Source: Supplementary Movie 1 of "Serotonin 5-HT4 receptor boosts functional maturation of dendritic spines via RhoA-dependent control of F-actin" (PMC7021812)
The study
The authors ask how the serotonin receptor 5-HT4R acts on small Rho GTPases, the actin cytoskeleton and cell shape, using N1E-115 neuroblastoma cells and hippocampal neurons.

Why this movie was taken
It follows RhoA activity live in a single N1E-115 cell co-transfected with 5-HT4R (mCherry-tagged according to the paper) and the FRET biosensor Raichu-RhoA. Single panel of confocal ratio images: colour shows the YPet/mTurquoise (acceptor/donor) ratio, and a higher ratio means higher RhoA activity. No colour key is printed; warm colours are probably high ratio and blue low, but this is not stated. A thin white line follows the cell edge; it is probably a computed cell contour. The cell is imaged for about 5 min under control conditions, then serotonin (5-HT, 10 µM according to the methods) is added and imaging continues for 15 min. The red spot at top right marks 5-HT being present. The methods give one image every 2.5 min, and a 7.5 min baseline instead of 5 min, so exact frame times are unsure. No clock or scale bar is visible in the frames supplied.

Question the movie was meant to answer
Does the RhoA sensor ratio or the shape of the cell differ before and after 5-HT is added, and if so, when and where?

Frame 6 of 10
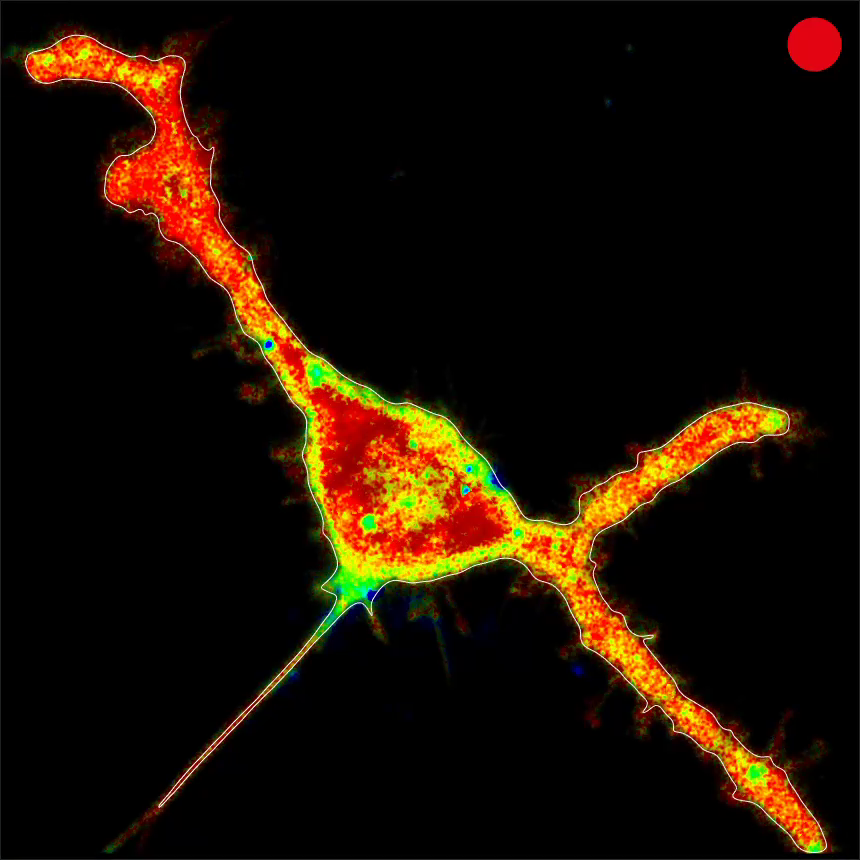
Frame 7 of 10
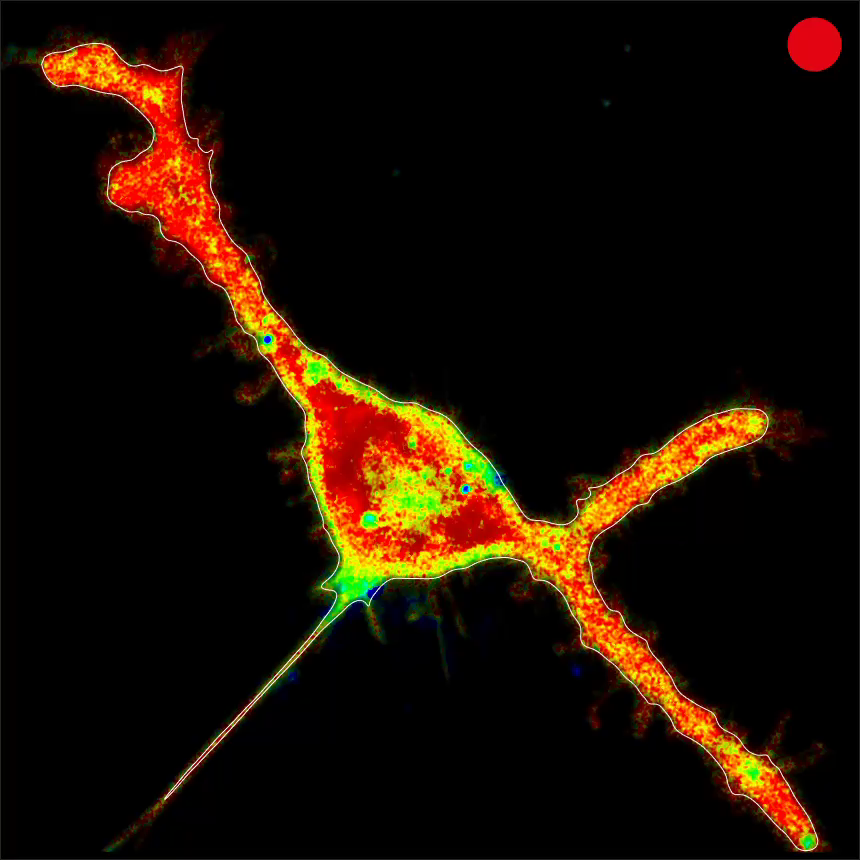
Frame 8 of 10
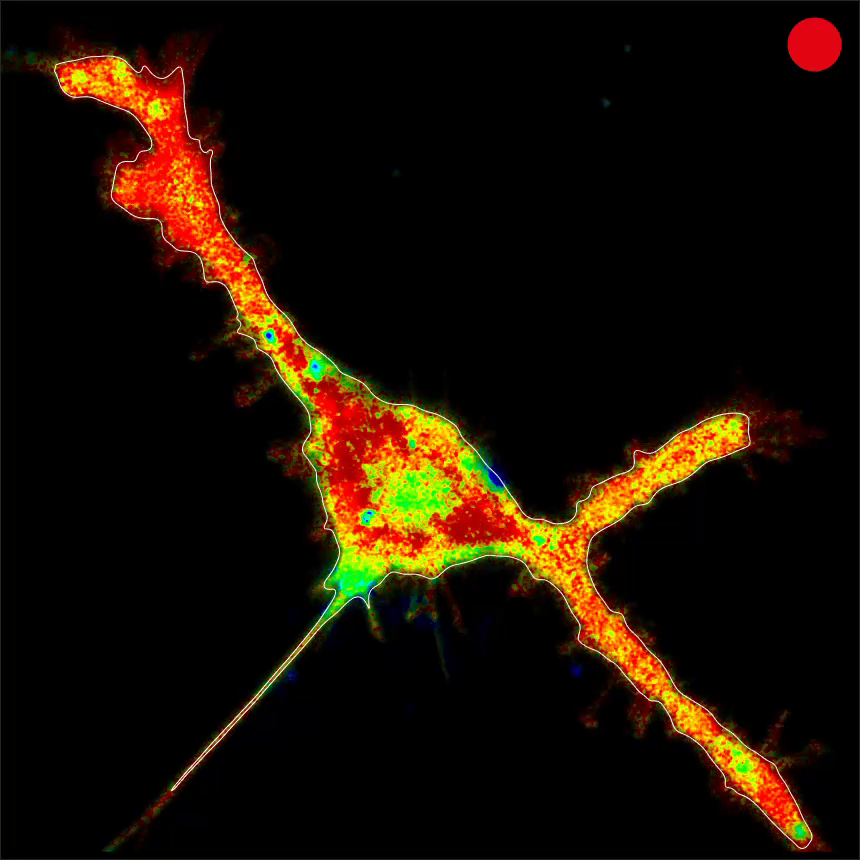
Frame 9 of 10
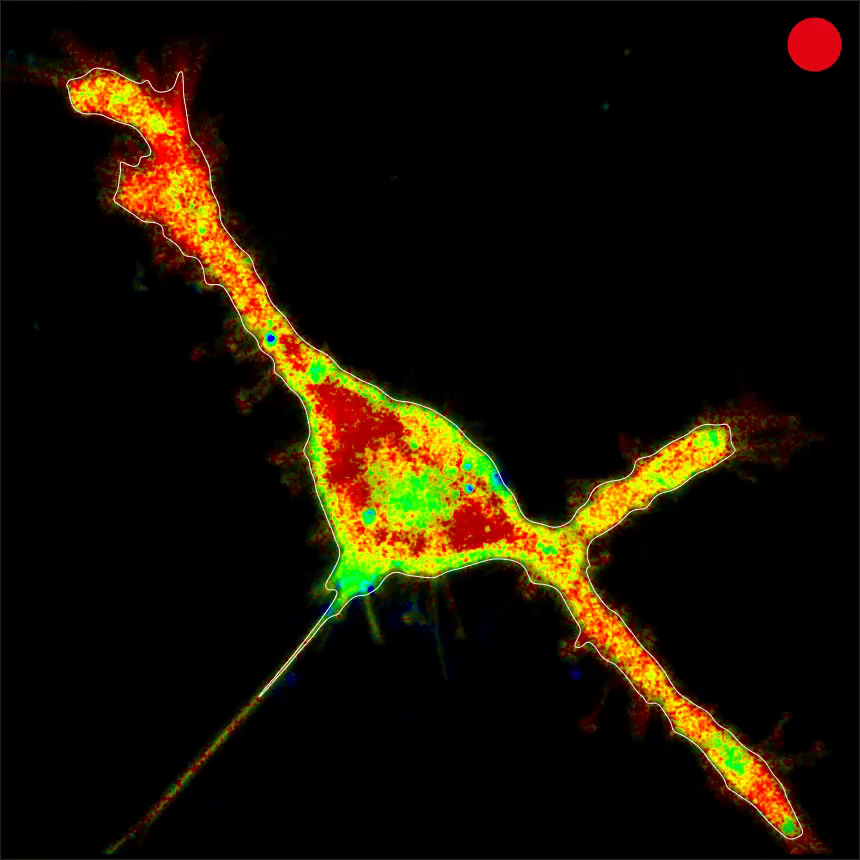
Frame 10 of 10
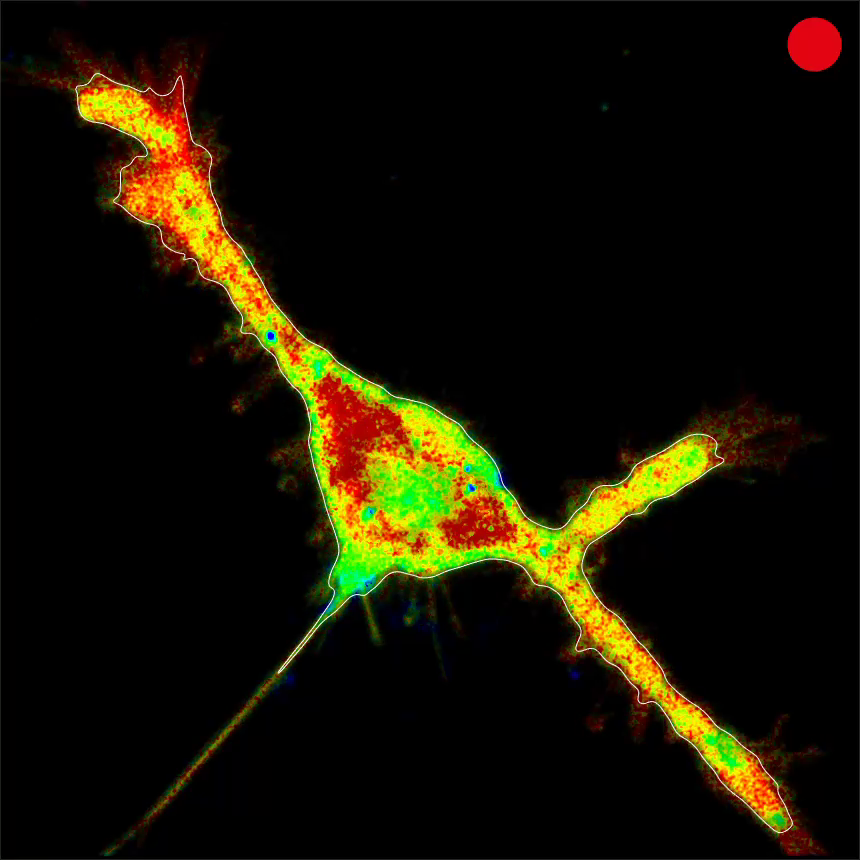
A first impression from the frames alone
The end of the lower branch may move as a unit, so shortening may lie in the shaft. Seen: a low-ratio patch near the end of the lower branch recurs in most frames. As the branch shortens, the patch shifts toward the fork with the tip and keeps roughly the same distance from it. Inference: if the patch marks a fixed piece of cytoplasm, length is lost between the patch and the fork by shaft contraction or buckling, not by disassembly at the tip. This would fit the RhoA rise along the whole shaft. The patch's identity and exact borders are uncertain.

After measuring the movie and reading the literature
Marks inside one shortening nerve-cell branch slide inward
In one branch of one nerve-like cell given serotonin, marks inside the branch slide toward the cell body as its tip withdraws, which suggests that the outer part of the branch is drawn in rather than dissolved at the tip, but the marks may not be fixed pieces of the cell.

The tests that would settle this cannot be run here: there are no true fiducials, no vehicle movie and no myosin or ROCK block in this assay. What follows rests on one branch of one cell. The one other branch measured did not support shaft shortening (0 of 1).

The reader saw a low-ratio patch travel with the tip of the lower branch and proposed that the end moves as a unit while the shaft shortens. The travel is real over frames 6-10. With the fork still, from frame 5 to 10 the tip moves back 50 px, a second low-ratio mark at the tip 55 and the patch centroid 41; from frame 6 the patch-tip mark gap stays at 91-95 px. But the patch is a poor marker. It wandered about 20 px before retraction, spread from 16 to 44 px wide, and from its distal edge the gap falls by about a fifth.

Two brightness notches, independent of the ratio colour, moved 12 and 17 px, about twice their baseline wobble, and are shallow. I deformed frame 5 by several models and measured each the same way. Tip loss alone leaves notches and patch still; whole-shaft shortening with a rigid end moves the nearer notch 46 px; even shortening moves it 34. None fits. A graded, distal-weighted shortening fits, but so does loss in a short zone just proximal to the patch with a nearly rigid end. The reader's broad version is disfavoured; a narrow version survives. If the marks are material, about 70% of the loss lies in the outer 38% of the branch.

Side feet by the patch moved about 10 px and others hardly at all, so the interior seems to slide past partly anchored membrane, and dim material stays where the tip had been. A ratio pattern that drifts and reforms remains a serious rival (about 30%). In the right fork the tip withdrew 85 px while a contour shoulder moved little, which favours loss near the end there. Cause is untested: the movie has no actin or myosin signal. Frames 1-3 cut off the tip. Movie 2 appears to enlarge the same cell.

The paper shows this cell's shortening (Fig. 1d, f) and, in population data, no significant compaction under ROCK inhibition, but not where a neurite loses length. Graded distal bulk retraction is already measured with docked mitochondria in 31 neurons (PMC5544698); shaft pull and distal Rho/ROCK contraction are also described (PMC3705140; PMC4179426). Little is left as new.

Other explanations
1. Ratio pattern, organelle cluster or focus effect that moves or reforms behind the tip (about 30%). For: patch wanders about 20 px before retraction, broadens later, and outruns the nearby notch (gap 37->13 px). Against: notches also move inward, by about twice their wobble.

2. The reader's rigid distal unit. Whole-shaft form: disfavoured, as notch 1 moved 17 px, not 46. Narrow form, loss in the roughly 40 px just proximal to the patch: fits as well as graded, and is part of the 55% above.

3. Tip disassembly over a still shaft (about 10%). For: in the right fork the tip goes 272->187 while the contour shoulder goes 121->105 (f1-f5 range 110-121) and a ratio peak near 120 in f5 is at 121 in f9, though it is at 132-135 in f6-f7 and absent in f8 and f10. Against, in the lower branch: patch and both notches move.

4. Uniform shortening or drift (about 5%). Predicts twice the seen notch shift; the fork is still.

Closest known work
Nearest: PMC5544698 (opened by keyword passages). In chick sensory axons nocodazole induces bulk retraction of the distal axon: docked mitochondria in the distal 75 µm or so move back with a graded profile and those beyond 100 µm stay still. Same: graded, distal bulk retraction. Different: stimulus and cell; true fiducials, 31 neurons.

PMC3705140 (opened by keyword passages): NG108-15 pull retraction, forces in central domain and shaft dragging the growth cone.

PMC4179426 (opened by keyword passages): CB1R-G12/13-Rho-ROCK-myosin II retraction of the distal 60-70 µm, with membrane remnants; also Neuro2A neurites.

PMC7021812 (source, opened): the retraction, not its internal distribution.

Left as new: only a 5-HT4R/N1E-115 instance, one branch, with weaker markers.

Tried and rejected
2D texture tracking: ratio texture decorrelates; brightness texture failed synthetic tests distally; dropped. Background specks for drift: search swamped by a flat border; fork crotch used instead. A blue speck that moved about 7 px: may be cell-attached; not used. Right fork: marks too intermittent for a strain profile, and what is there goes against shaft shortening. Whole-shaft loss with rigid end, uniform shortening and tip-only loss: none fits. My earlier rejection of every rigid-end model was too broad; the narrow form fits.

